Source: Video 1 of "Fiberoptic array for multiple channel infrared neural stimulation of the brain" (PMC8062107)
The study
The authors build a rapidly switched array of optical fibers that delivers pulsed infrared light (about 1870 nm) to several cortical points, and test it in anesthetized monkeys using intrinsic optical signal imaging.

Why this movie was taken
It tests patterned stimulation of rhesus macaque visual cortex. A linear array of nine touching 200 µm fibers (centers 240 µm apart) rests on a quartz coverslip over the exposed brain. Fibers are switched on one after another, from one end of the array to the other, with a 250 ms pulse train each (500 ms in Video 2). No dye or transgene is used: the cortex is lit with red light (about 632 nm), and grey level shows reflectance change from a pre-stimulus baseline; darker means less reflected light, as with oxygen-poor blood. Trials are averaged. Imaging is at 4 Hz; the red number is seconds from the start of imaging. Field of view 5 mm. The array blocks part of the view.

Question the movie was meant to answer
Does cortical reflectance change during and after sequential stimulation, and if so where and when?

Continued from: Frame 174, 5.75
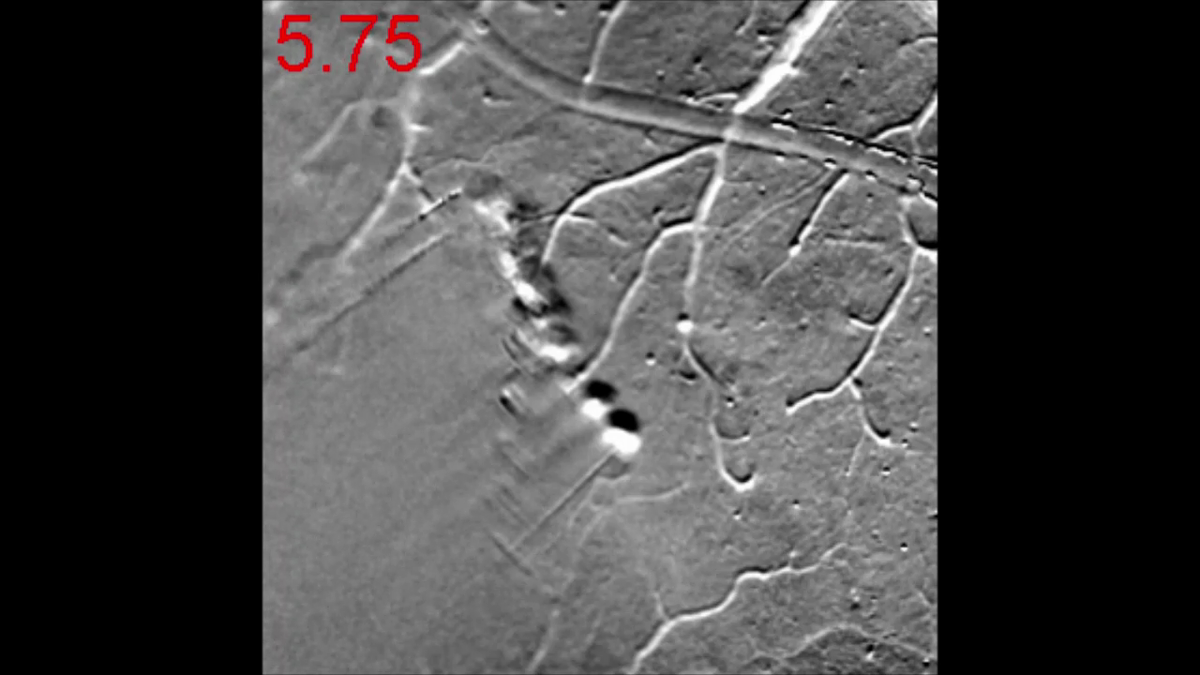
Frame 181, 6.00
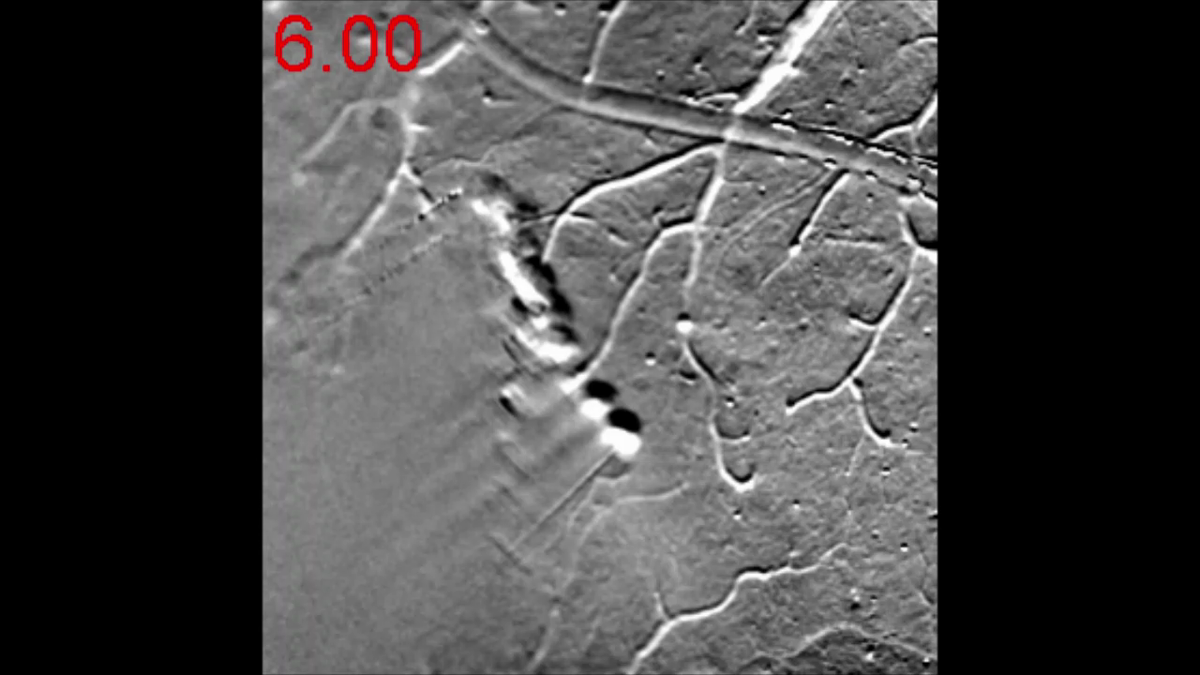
The brain reaches the far end of its excursion, and most of what changes in the cortex is further displacement. Surface vessel edges strengthen by about a sixth across the field, the spots at the lowest tips grow slightly, and dark and light strips along the upper and middle tips intensify together. Rising deoxyhemoglobin or blood volume should darken tissue without brightening its neighbour, and should grade outward, yet parenchyma just beyond the strips darkens only slightly. The strips were similarly bold at the two earlier excursions, so they need no new activation.

The edges of the upper fiber shafts fade at the same time, while the lowest shaft barely changes, so the moving tissue may be nudging the upper fibers. Heating at the tips cannot be excluded, but the paired strips give it little support.

Compared with 3.25 s, when the brain was about equally displaced, cortex above the upper branch is no longer dark and the upper and middle branches are clearly lighter across their width. These branches probably now drain better-oxygenated blood. The remote patch does not darken, so synaptic recruitment gains no evidence.

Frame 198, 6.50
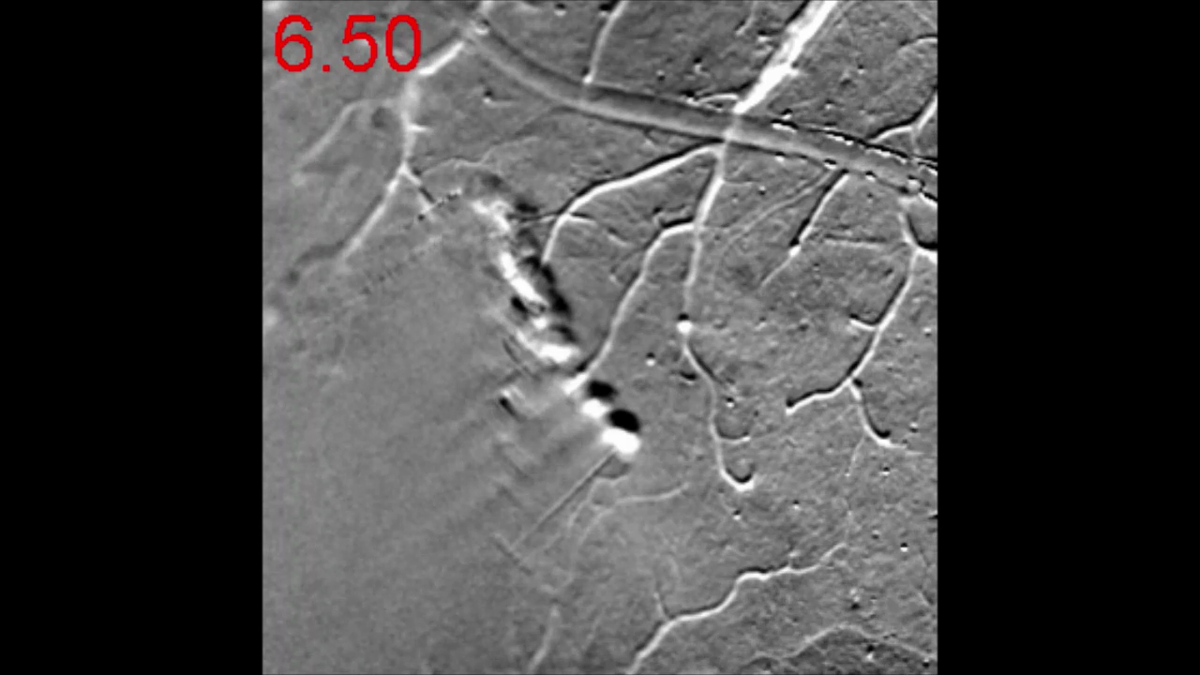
The brain begins its return from the third excursion, and cortex beside the fibers shows no new darkening. Over this half second surface vessels lose about a seventh of their one-sided edge contrast, and the spots at the lowest tips and the strips against the upper fibers weaken with them. The start is slow, as it was after the excursion near 3.25 s, and a quick swing followed by a slow return suits inflation and passive deflation of the lungs.

Parenchyma beside the middle and upper fibers is nearly uniform and lightens slightly as displacement eases, and the tissue above the upper branch stays close to its starting reflectance, so the local response has largely recovered. The upper and middle branches remain light across their width while the edges weaken, which favours better-oxygenated blood, or less vessel volume, over brain position. Vessels on the far side of the array are light too, so part of this may be a field-wide change.

The weak remote patch lightens slightly rather than growing, so synaptic recruitment gains no support.

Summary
Visual cortex couples neuronal activity to blood supply. Working neurons and astrocytes use oxygen, then arterioles usually dilate. Infrared heating can depolarize cells and may also act on vessels directly, so red reflectance reports the outcome indirectly. Parenchyma beside the lower fibers darkened from 0.25 s and was darkest near 0.75 s. The darkening then moved up the array, greatest beside the middle fibers at 1.50 s and in a core beside the uppermost fibers at 2.75 s, probably reflecting more deoxyhemoglobin or blood volume. Each site then recovered: the core was at about 60% of its depth by 3.25 s, a quarter by 4.00 s and nearly clear by 4.50 s, while cortex beside the middle fibers was back at its starting level by 4.50 s. Branches bordering the response turned dark, then light by 5.25 s. A spot about 0.7 mm from the lower tips darkened early with the lower site; a patch about 1.5 mm away appeared by 1.75 s, faded, and darkened again by 5.25 s. Throughout, the brain swung out quickly and back slowly, with peaks near 0.75, 3.25 and 6.00 s, probably with ventilation.

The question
Yes, cortical reflectance changes beside the array, in order from its lower to its upper end. At 0.3 to 0.55 mm from the tips, the darkening travels at about 0.9 mm/s, or 0.28 s per fiber, close to the 0.25 s given to each fiber. In the companion recording of the same cortex with slower stepping, it travels at half that speed, 0.56 s per fiber, while the brain movements keep the same timing. That ties the moving response to stimulation rather than motion, and identifies this as the 250 ms recording. Comparing moments of equal displacement (0.75 with 3.25 s, 3.25 with 6.00 s) confirms the rise and the recovery. The movie does not mark stimulus onset or offset, so "during" and "after" cannot be separated exactly for each fiber, and there is no unstimulated control. Red reflectance alone cannot separate neuronal activation from direct effects of heat on vessels or scattering.

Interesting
First, the upper and middle branches are dark while the neighbouring cortex is dark, and light afterwards, in comparisons at matched brain position. In the companion recording, with longer trains, they darken more and for longer, and the trunk they join darkens too. They are probably veins carrying oxygen-poor, then oxygen-rich blood from stimulated cortex. Confidence is fairly high for drainage of dark blood, moderate for the later lightening, because vessels on the far side of the array also lighten here. Multiwavelength imaging and flow measurements with sham trials would test this.

Second, the patch about 1.5 mm from the middle tips is darkest near 5.25 s here and at a similar time in the companion, although the fibers are stepped twice as slowly there. It thus does not follow the fiber sequence. A slow vascular change or fluid beneath the coverslip, modulated by breathing, explains it better than recruitment through horizontal connections. Confidence in recruitment is low. Electrode recordings there, with and without synaptic blockade, would help, as would rinsing away fluid.

Third, displacement survives trial averaging and has the same timing in both recordings, so breathing was probably locked to trials. Similar cat experiments started image acquisition in step with respiration (PMC11297274). Confidence is fairly high. The record of ventilator phase, or registering images before averaging, would test how far movement shapes the apparent response.

